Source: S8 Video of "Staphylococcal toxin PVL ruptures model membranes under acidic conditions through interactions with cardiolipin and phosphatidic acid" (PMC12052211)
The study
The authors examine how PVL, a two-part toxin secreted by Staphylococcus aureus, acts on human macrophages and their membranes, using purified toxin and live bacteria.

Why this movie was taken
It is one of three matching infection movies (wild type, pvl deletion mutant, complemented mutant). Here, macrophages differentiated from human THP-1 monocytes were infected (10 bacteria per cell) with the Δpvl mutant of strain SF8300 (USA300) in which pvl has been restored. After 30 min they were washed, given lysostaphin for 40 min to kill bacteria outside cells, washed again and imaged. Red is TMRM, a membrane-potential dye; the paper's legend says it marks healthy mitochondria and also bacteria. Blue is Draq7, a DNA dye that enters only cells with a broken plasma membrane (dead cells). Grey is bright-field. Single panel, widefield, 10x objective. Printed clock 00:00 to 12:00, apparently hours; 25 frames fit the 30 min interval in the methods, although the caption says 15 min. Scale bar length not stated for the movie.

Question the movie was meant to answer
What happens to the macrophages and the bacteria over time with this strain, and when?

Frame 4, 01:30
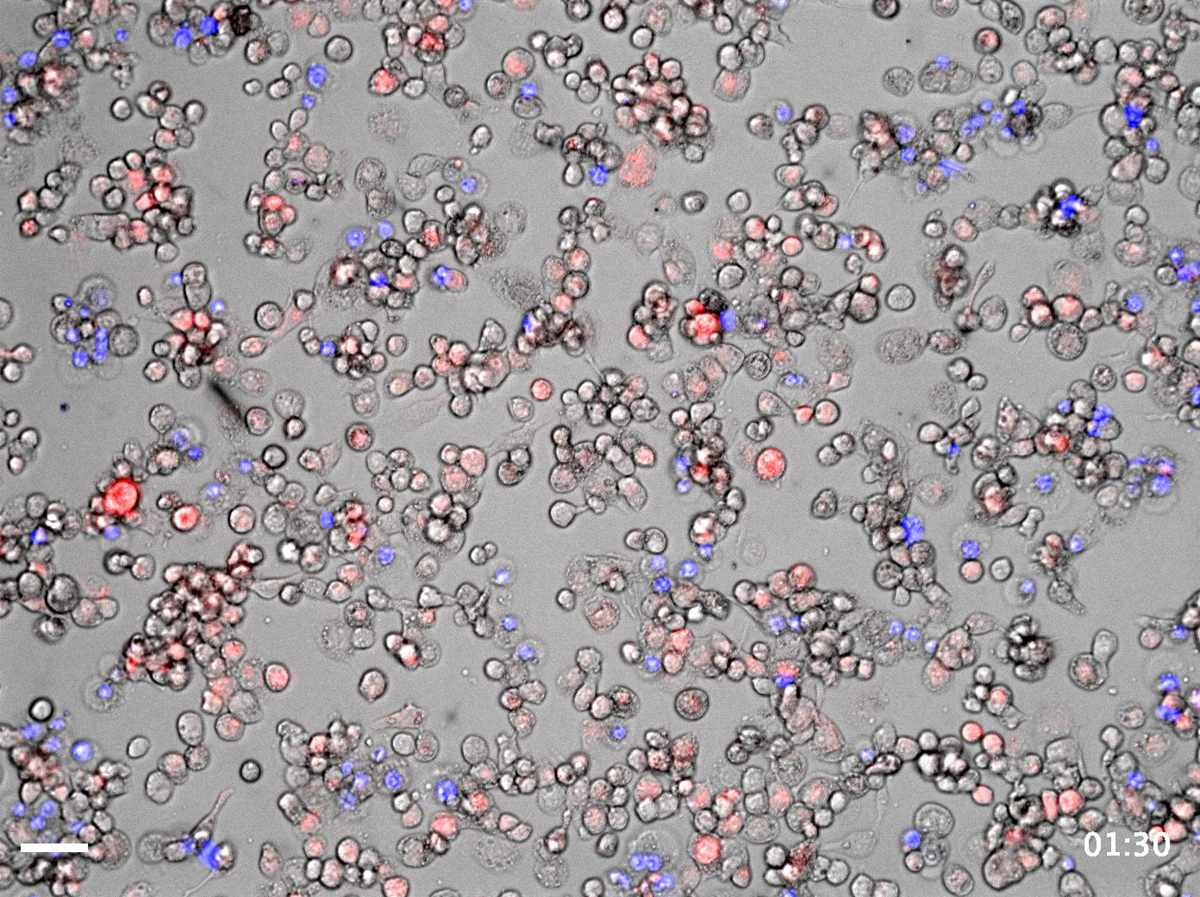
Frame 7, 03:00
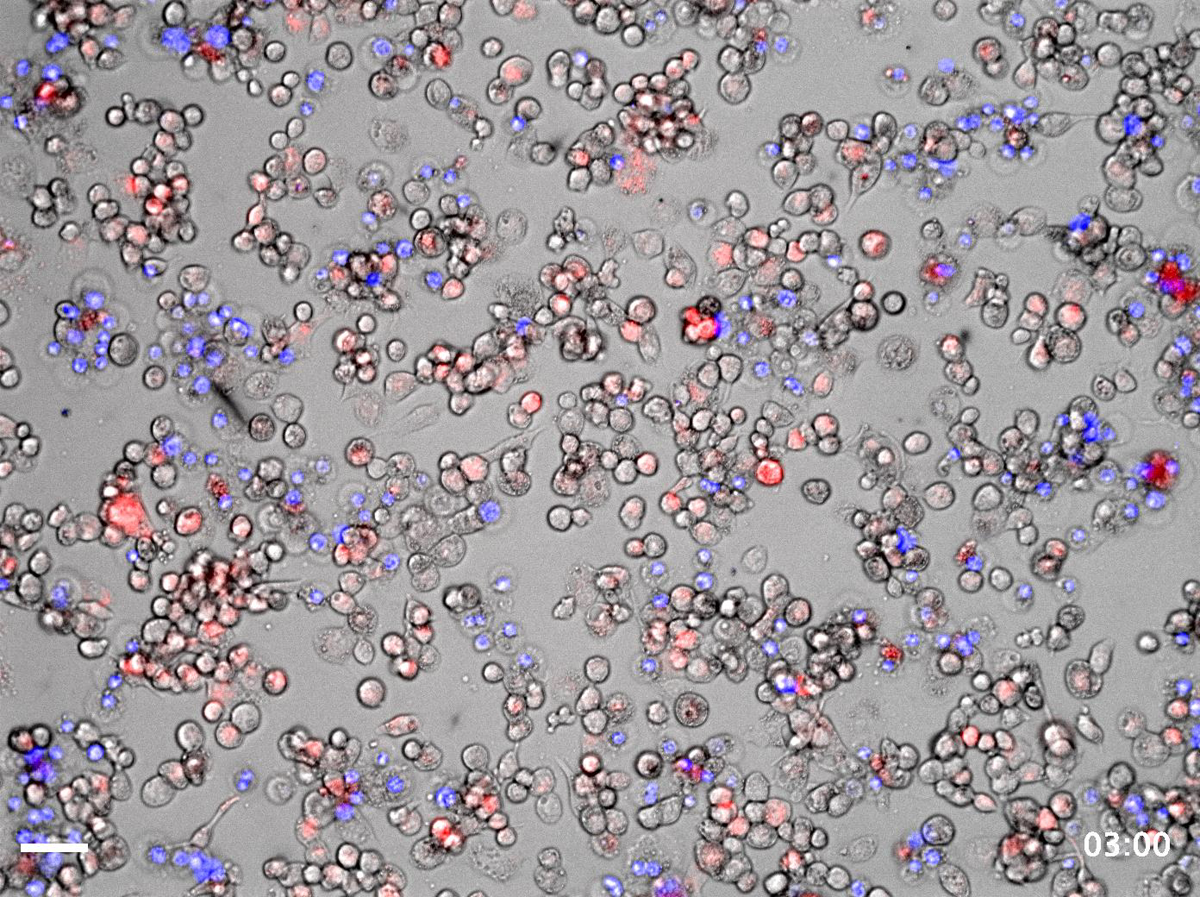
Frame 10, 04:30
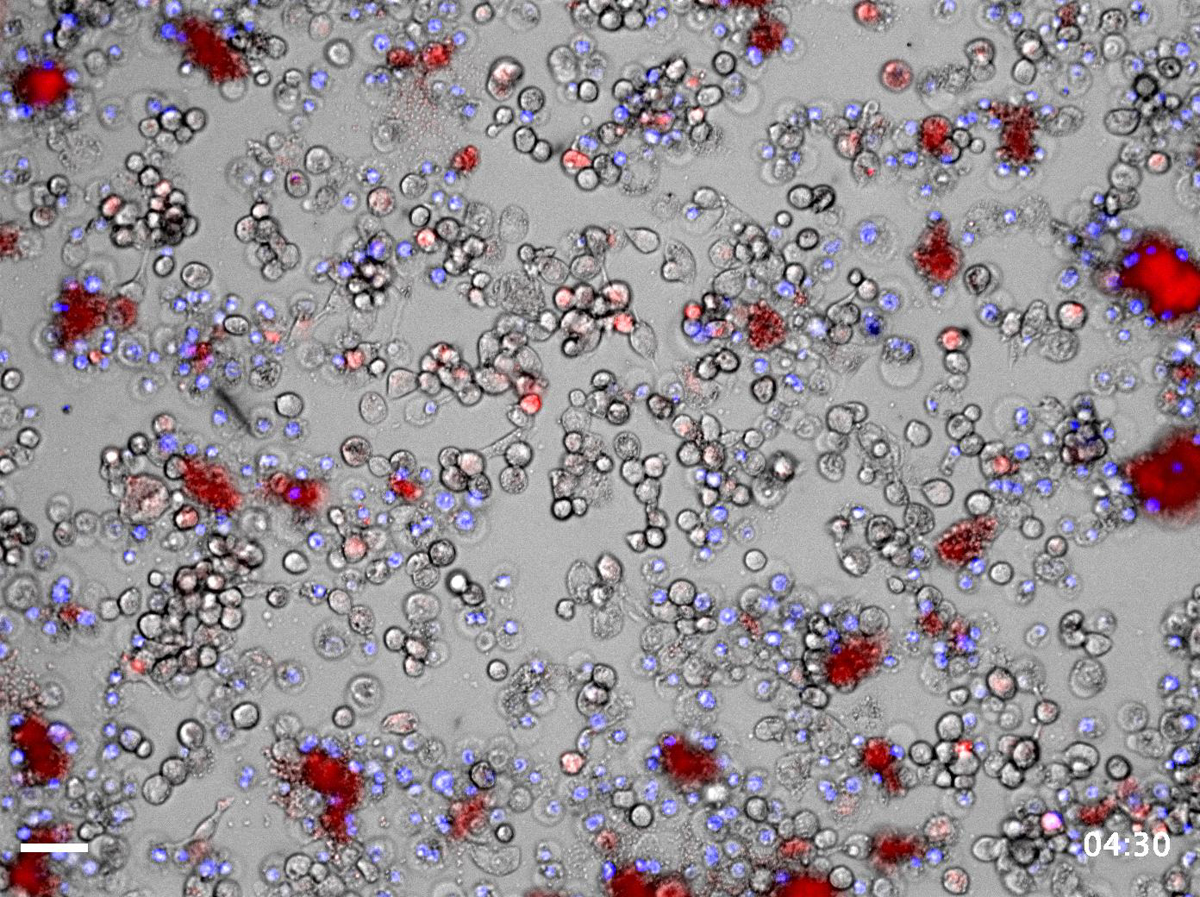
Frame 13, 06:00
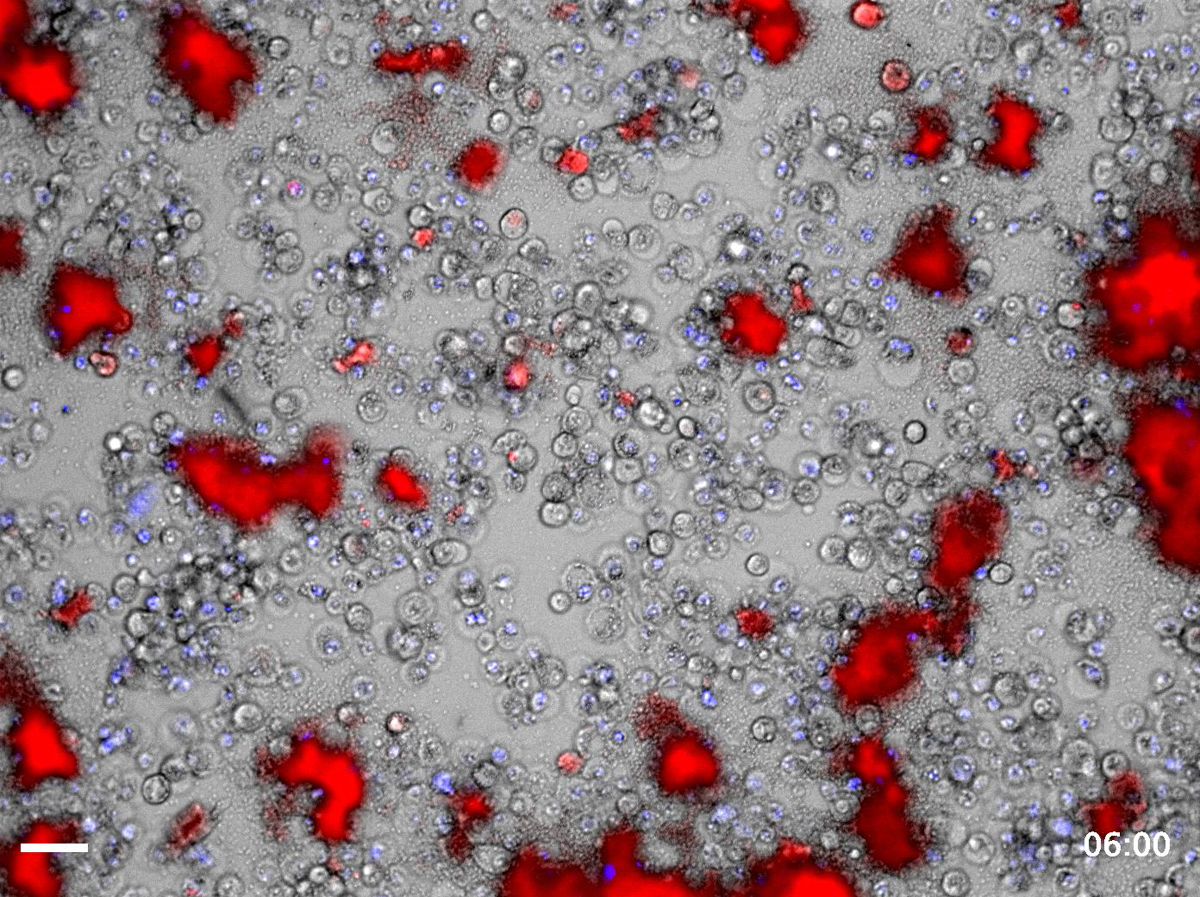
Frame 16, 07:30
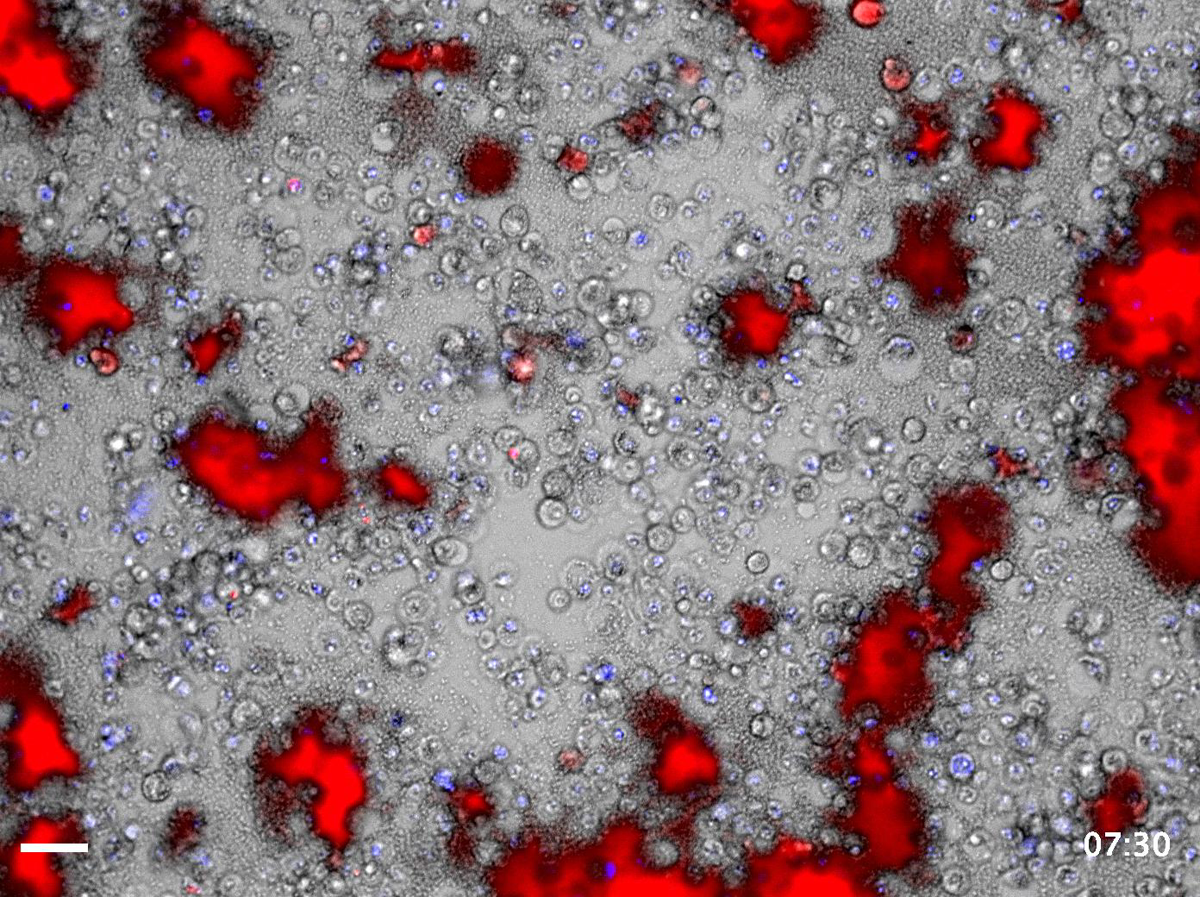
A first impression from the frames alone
Two kinds of host death: an early patchy Draq7-bright wave, then a near-synchronous Draq7-poor collapse. Early deaths (00:30-04:00) are patchy, and most show strongly Draq7-stained nuclei. Between 04:00 and 05:00 the remaining macrophages lose TMRM almost together, even far from colonies. They then turn pale and swollen by 06:00, many with little Draq7. Inference: the first wave may depend on each cell's own bacteria or its neighbours, and the second on a diffusible factor passing a threshold, such as accumulated toxin, acid or nutrient loss. Ion-permeable pores too small or too few for Draq7 could depolarise and swell cells before full rupture. Nuclease, dye depletion or display scaling could also make late deaths look Draq7-poor.

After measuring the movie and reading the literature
Patchy deaths, then mass death and fading nuclei
Macrophages carrying live Staphylococcus aureus first die nearer to growing bacterial colonies, then most of the rest lose mitochondrial signal within 1.5 hours (2 hours or more without the PVL toxin), and at least part of the weak staining of the late dead cells arises because about half of the older dead nuclei lose their stain at the same time.

The cause of the late collapse could not be tested: there is no medium transfer, nuclease mutant or raw channel here. What can be tested is when and where cells change, and that only partly supports the first reader.

The synchronous phase is real. In S8, 128 of 139 TMRM-positive macrophages lost the signal within three frames of frame 9, against 26 of 196 in an earlier window. TMRM fell before Draq7 entered, and cells turned pale and swollen. The early phase is biased towards colonies, but in S8 this is significant at one frame only (frame 9, 85 against 141 px). It is firmer in wild type and in the pvl mutant.

The same sequence occurs in 3 of 3 infection movies. In the pvl mutant it is about 1.5 h later and more spread out: 187 of 331 cells lost TMRM within three frames. PVL is therefore not required, although it may hasten the process. I infer that escaped bacteria grow outside and that a secreted product becomes lethal. LukAB is a plausible candidate, since culture filtrates kill THP-1 cells through it. Acid, nutrient loss and uptake of TMRM by bacteria are untested.

The 'Draq7-poor' label needs narrowing. Nuclei that had died earlier also dim across the collapse: 46 of 90 trackable nuclei halved within three frames, against 4 of 40 before it; wild type 37 of 94 against 1 of 24; mutant 57 of 107 against 1 of 25. No nucleus halved in the toxin-only movie (0 of 6, 12 and 11), and four debris specks stayed bright. The fade did not depend on distance from colonies. Digestion of exposed DNA by nuclease fits but is unproven; dye binding elsewhere and defocus remain possible, as the toxin-only movie had few dead cells and sharpness fell together with the stain.

Evidence against my reading remains. New late nuclei were about half as bright as older nuclei in the same frame, lower than the 0.66-0.90 seen early. Small pores or brief entry could explain this, so a distinct late death is not excluded. Half of the tracked old nuclei did not halve, and over five frames the uncorrected counts separate poorly (64 of 105 against 21 of 45).

The paper already plots the two-speed death curve and the mutant's delay (Fig 6E) and TMRM loss before Draq7 with purified toxin (Fig 4E). I did not find the spatial switch or fading nuclei there. The practical point is modest: late Draq7 intensity may understate death.

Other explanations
A. Late deaths with small or few pores that admit little Draq7 (0.25 as main cause of the dim look). For: TMRM loss leads Draq7 by 1-2 frames; new late nuclei are half as bright as old ones in the same frame, beyond the early ratio; pale swollen cells also in S2. Against: old nuclei fade too; late cohorts in S6 and S7 peak at 85-105 before fading.
B. Draq7 depleted, or held by bacteria or loose DNA (0.25 for the fade). For: fade follows mass death. Against: integrated nuclear blue more than halves instead of being shared out. S2 had few dead cells (up to 36 nuclei), so it does not exclude this.
C. Bleaching, lamp or display rescaling (0.05). Against: specks (only 4 in two movies) and S2.
D. Defocus or bacterial haze (0.15 for the fade). For: sharpness falls at the same frames. Against: specks remain bright.
E. Bacteria take up TMRM and starve the cells of dye (0.2 as a contributor). For: colonies brighten as cells dim. Against: swelling and Draq7 entry follow; in S7 colony cover is only 2.5-5%.
F. Acid or nutrient exhaustion as trigger (0.2). Untested.

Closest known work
Nearest: PMC12052211 (source, opened): same death curve, mutant delay and TMRM-before-Draq7 order (with purified toxin). Left as new: single-cell synchrony in infection, the switch from colony-biased to unbiased death, and fading of already dead nuclei.
PMC4466499 (opened): THP-1 cells killed by culture filtrate or extracellular bacteria, and separately by phagocytosed bacteria, through LukAB. Same two routes of killing; differs in endpoint assays, with no movie of one phase following the other.
PMC8960049 (opened): staphylococcal nuclease digests host DNA, feeding a phagocyte-killing pathway. Does not show, in the passages read, stain loss from dead nuclei.
PMC11237449, PMC6849659 (search summaries only): nuclease degrades biofilm DNA and neutrophil traps.
PMC6482146 (search summary only): DNA dye misreports bacterial viability for another reason.

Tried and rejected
PVL as a required threshold factor: rejected by S7. Fade spreading outward from colonies: no correlation across the collapse in any of three movies; one pre-collapse value in S8 was negative (rho -0.42, p=0.004, n=45), meaning nuclei nearer colonies kept more signal, opposite to local digestion. Five-frame fade counts: rejected as contaminated by lost tracks; three-frame counts used and both versions reported. Capture of Draq7 by TMRM-positive cells: S8 74% against 54% at random points (S6 86/68, S7 83/60), too weak to say every late cell stains. Blue inside colonies fell too (S8 200 to about 50), but thickness makes it unusable. Red was measured against each frame's own background because it varies between frames.

